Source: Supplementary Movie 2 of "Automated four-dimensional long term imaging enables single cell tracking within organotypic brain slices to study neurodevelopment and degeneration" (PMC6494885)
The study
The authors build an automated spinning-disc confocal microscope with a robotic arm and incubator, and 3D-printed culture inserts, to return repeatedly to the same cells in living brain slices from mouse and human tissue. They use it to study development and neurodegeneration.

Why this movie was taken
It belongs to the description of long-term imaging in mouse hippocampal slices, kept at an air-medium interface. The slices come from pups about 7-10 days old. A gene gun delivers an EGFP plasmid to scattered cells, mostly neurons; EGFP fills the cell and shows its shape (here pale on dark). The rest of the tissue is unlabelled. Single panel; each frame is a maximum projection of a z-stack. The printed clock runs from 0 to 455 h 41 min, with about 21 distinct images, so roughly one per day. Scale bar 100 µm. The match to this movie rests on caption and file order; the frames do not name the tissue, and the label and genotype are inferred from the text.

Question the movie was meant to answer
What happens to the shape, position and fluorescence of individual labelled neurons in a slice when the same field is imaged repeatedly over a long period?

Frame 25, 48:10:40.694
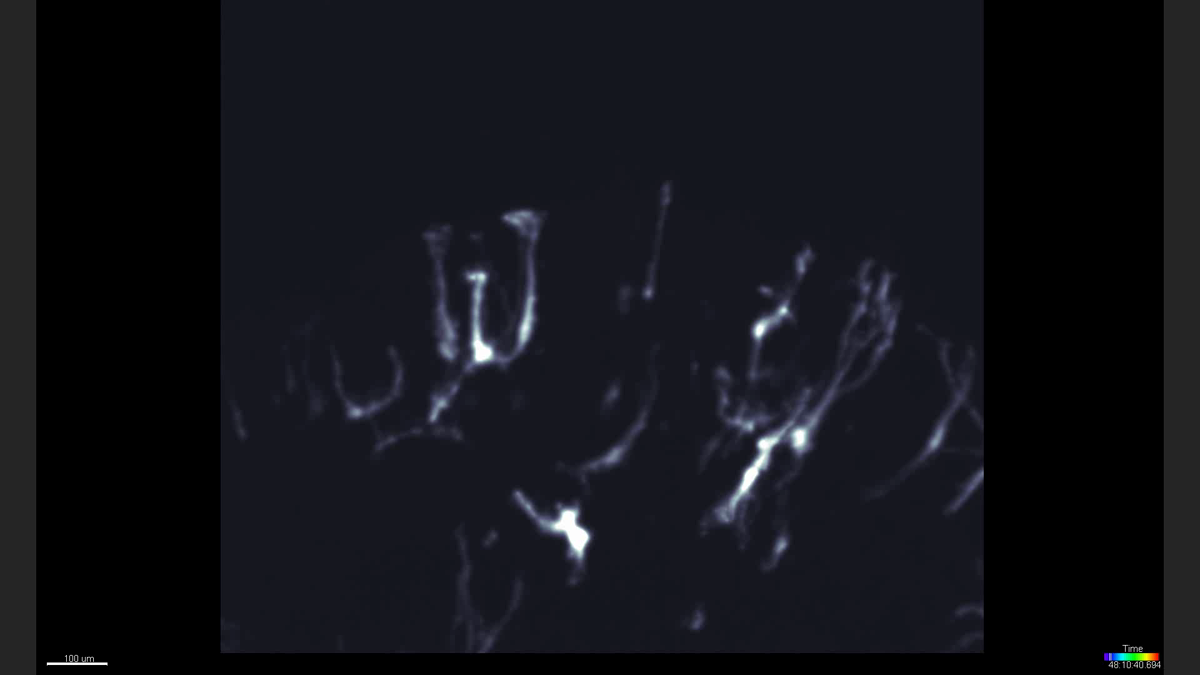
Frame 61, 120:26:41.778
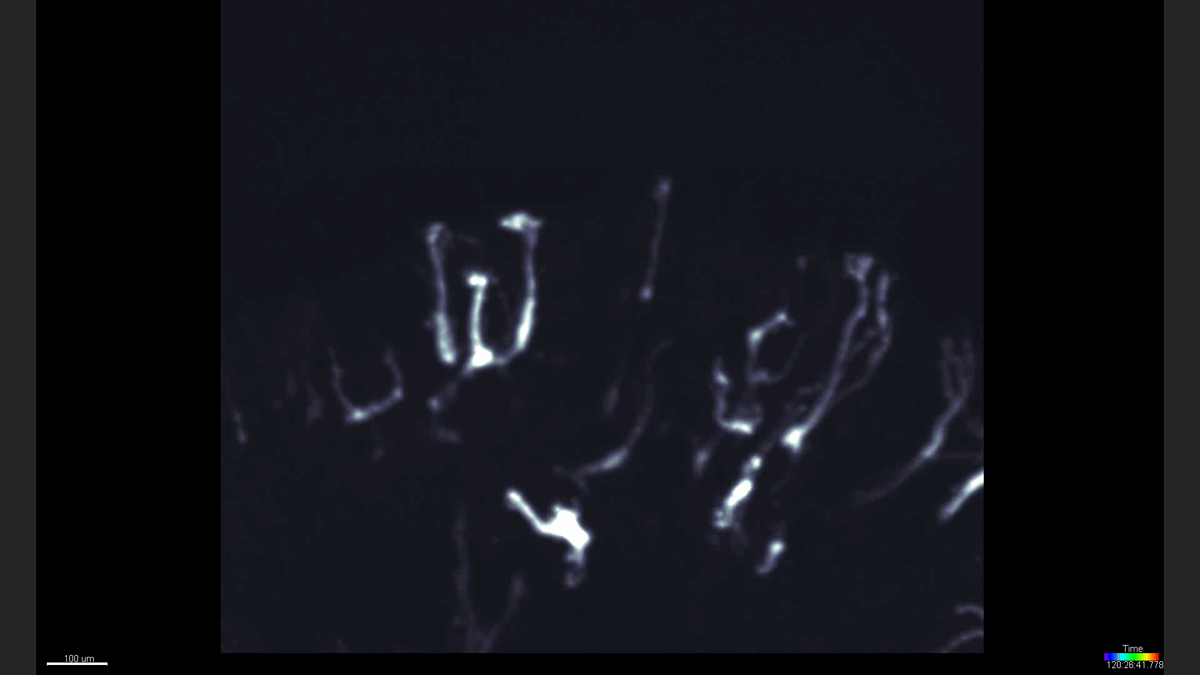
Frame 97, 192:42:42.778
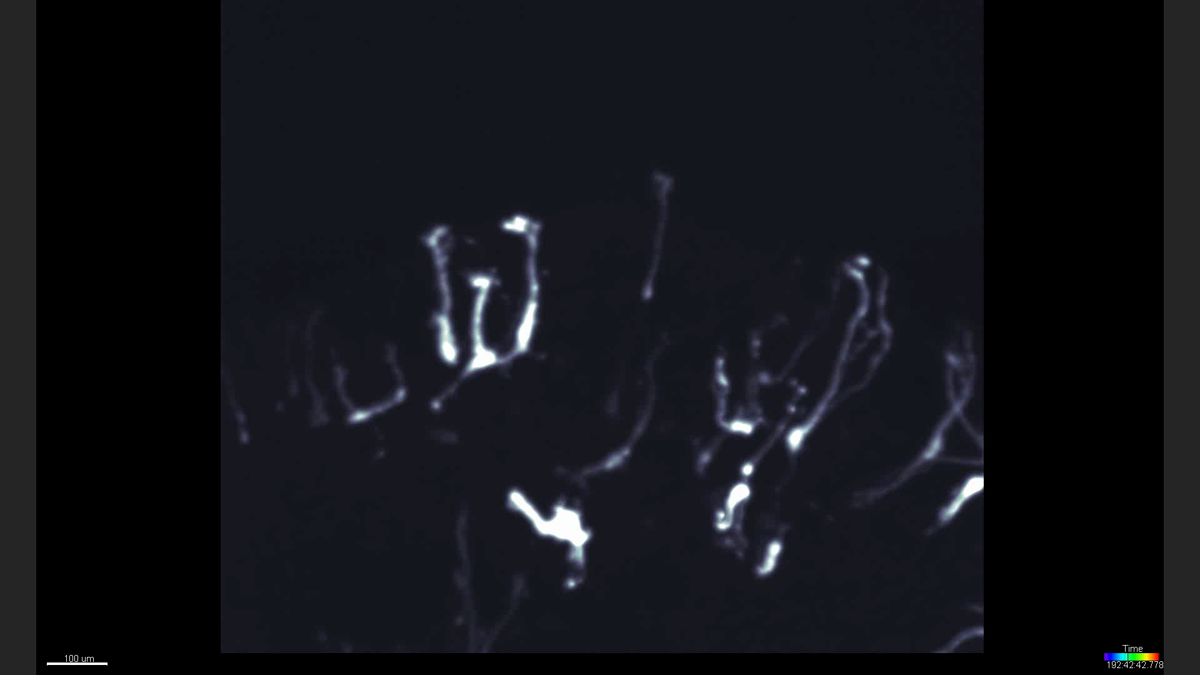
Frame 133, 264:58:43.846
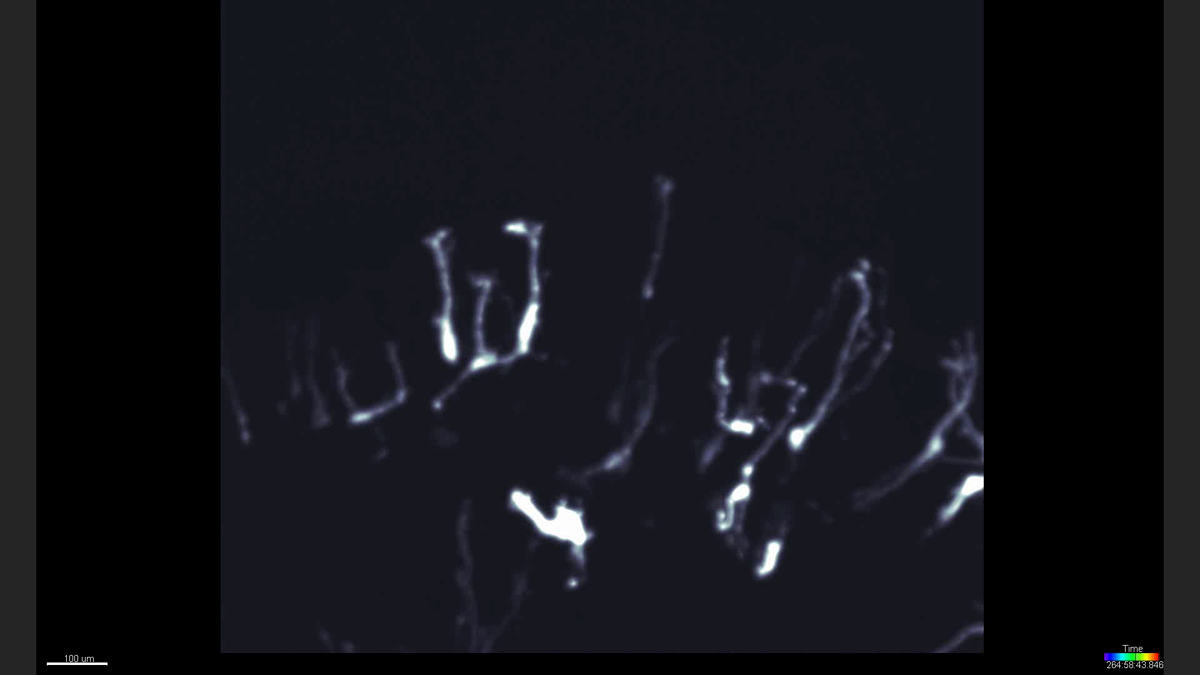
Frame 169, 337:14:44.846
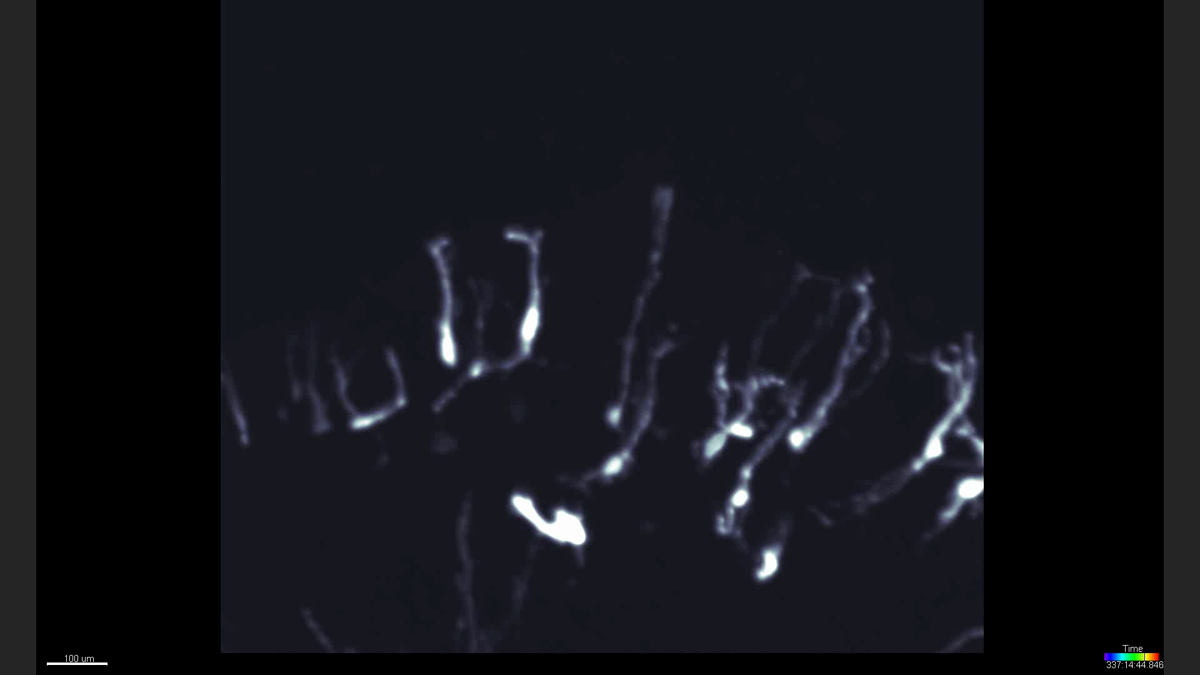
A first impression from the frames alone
A lost distal dendritic tip seems to reappear at the same tissue location about eight days later. Seen: at 48-120 h a small bright tip lies at the far end of the curved dendrite above the right-hand pair. It is not visible from about 144 h through the middle of the movie. From about 313-337 h a fine thread ascends from the angled link and ends in a small knob within roughly 10-20 µm of that old tip. The knob stays there to 455 h, and the small offset matches the downward shift of other tips. The notes record the curved dendrite as lost and the fine thread as a separate structure of unknown owner. Inference: a thinned distal arbor may have survived below detection and refilled, or a neurite may have regrown along the old track to the old target. This would be a second case of disappearance and return near the injured neuron. Chance superposition of another cell's branch remains possible.

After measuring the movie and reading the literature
A fading dendrite tip brightens again nearby
In one mouse brain slice filmed for 19 days, the tip of one damaged nerve-cell branch faded nearly to background and then brightened again about 15-21 micrometres from its dimmest position, linked by a thin thread to the branch's surviving stump; whether it is the same branch is untested.

Two tests that a survival or regrowth claim needs could not be run: tracing the thread through the original z-stack, and identifying its owner by a second label. The one continuity test the movie allows came out against an unbroken thread: the route is at background on days 5, 6 and 10. This is 1 dendrite in 1 slice, with no repeat.

What is seen is a fade and a return. The dendrite breaks up during the first week. Its tip falls from 93 grey levels above background to 9-10 on days 6-8, 4 on day 9 and 2 on day 10, then rises through 4, 7 and 17 to 58 on day 17. It is above the empty-field level on 6 of the 7 dim days; on day 10 it is no better than a vanished control. So the long disappearance reported by the first reader is mostly display contrast. The bright late knob lies 15-21 µm below the faint tip.

A thin thread joins the knob to a stump that never vanished. It lies close to the old dendrite (median 4.9 µm), but a straight line between the same endpoints lies as close, so retracing is not shown.

Three biological readings remain. A thin remnant may have refilled: faint distal signal on days 9, 11 and 12 supports this. The stump may have regrown: its visible end climbs between days 10 and 12, before the thread joins on day 13. Or a neighbour may have taken over: from day 13 a horizontal process joins the knob to the next dendrite's tip. I favour the remnant at about 45%, inferred. A depth change in a flattening slice is also possible.

The return overlaps a rise in EGFP in 2 of 3 right-side regions, which roughly double from day 12 to 16. The nearest one, the right bundle, falls, and the knob itself rises about sevenfold. A uniform gain change is excluded; a common cause is untested. The paper reports rising EGFP and, in Fig. 4c, clumping and degeneration of neighbours in what I found to be this same slice. The return may therefore belong to late deterioration rather than repair.

The event is not described in the text read or in Figs 2-4. The nearest opened paper, PMC5335612, shows daily-imaged slice dendrites thinning and withdrawing. What is left as possibly new is only the return near the old tip, in this one dendrite.

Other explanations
(1) Another labelled process takes over the site (about 20%). For: from day 13 to 17 a horizontal link joins the knob to the neighbouring dendrite's tip; shift of position. Against: faint peak present before this at the old site; thread meets the old stump.
(2) Regrowth from the stump (about 20%). For: shaft at background on days 5, 6 and 10; stump end appears to climb on days 10-12; same base. Against: faint distal signal is already there on days 9, 11 and 12; 24 h sampling cannot settle it.
(3) Optical change, e.g. altered depth or scattering as the slice flattens, or tip leaving the z-range (about 15%). For: only a projection is available; the supplement notes flattening. Against: an isolated tip at similar image height does not dip, and the same dendrite beads and breaks up while fading. Not excluded.
(4) Compression ghost: not favoured for days 6-9 because two control structures leave no ghost of that size; not excluded for day 10.

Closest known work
Nearest opened: PMC5335612 (passages plus a long stretch). Same: daily imaging of single neurons in hippocampal slice cultures; dendrites extend and retract, and one primary dendrite thins, disintegrates and withdraws almost completely. Differs: no re-brightening at the old site in what was read. Left as possibly new: only the return near the old tip, in one dendrite. PMC6494885 (opened): same slice, without this event. PMC12502544 (opened, passages): dendritic beading after excitotoxic insult, partly reversed by hyperosmotic treatment; differs in cause, form and duration. PMC11790675 (opened, passages): spine loss after denervation in slices, not dendrite return. PMC8699704 (search abstract only): dendritic arbor repair after stroke. PMC6671530 (Murphy 2008): tried, not openable; title only.

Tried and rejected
Uniform gain change: rejected, regions change in opposite directions. Lateral drift as cause of the dip: rejected. Route coincidence as evidence of retracing: rejected, a straight line fits as well. 'Detectable every day': withdrawn, day 10 is no better than a vanished control. 'No advancing end': withdrawn, the stump's visible end climbs on days 10-12. 'All right-hand neighbours brighten': narrowed to 2 of 3 regions. First path trace followed the neighbouring bundle and was redone with a mask. A small-box registration failed on late days and was not used. Movie 3 as an independent view: crop excludes the site. One guessed paper id opened an unrelated paper.

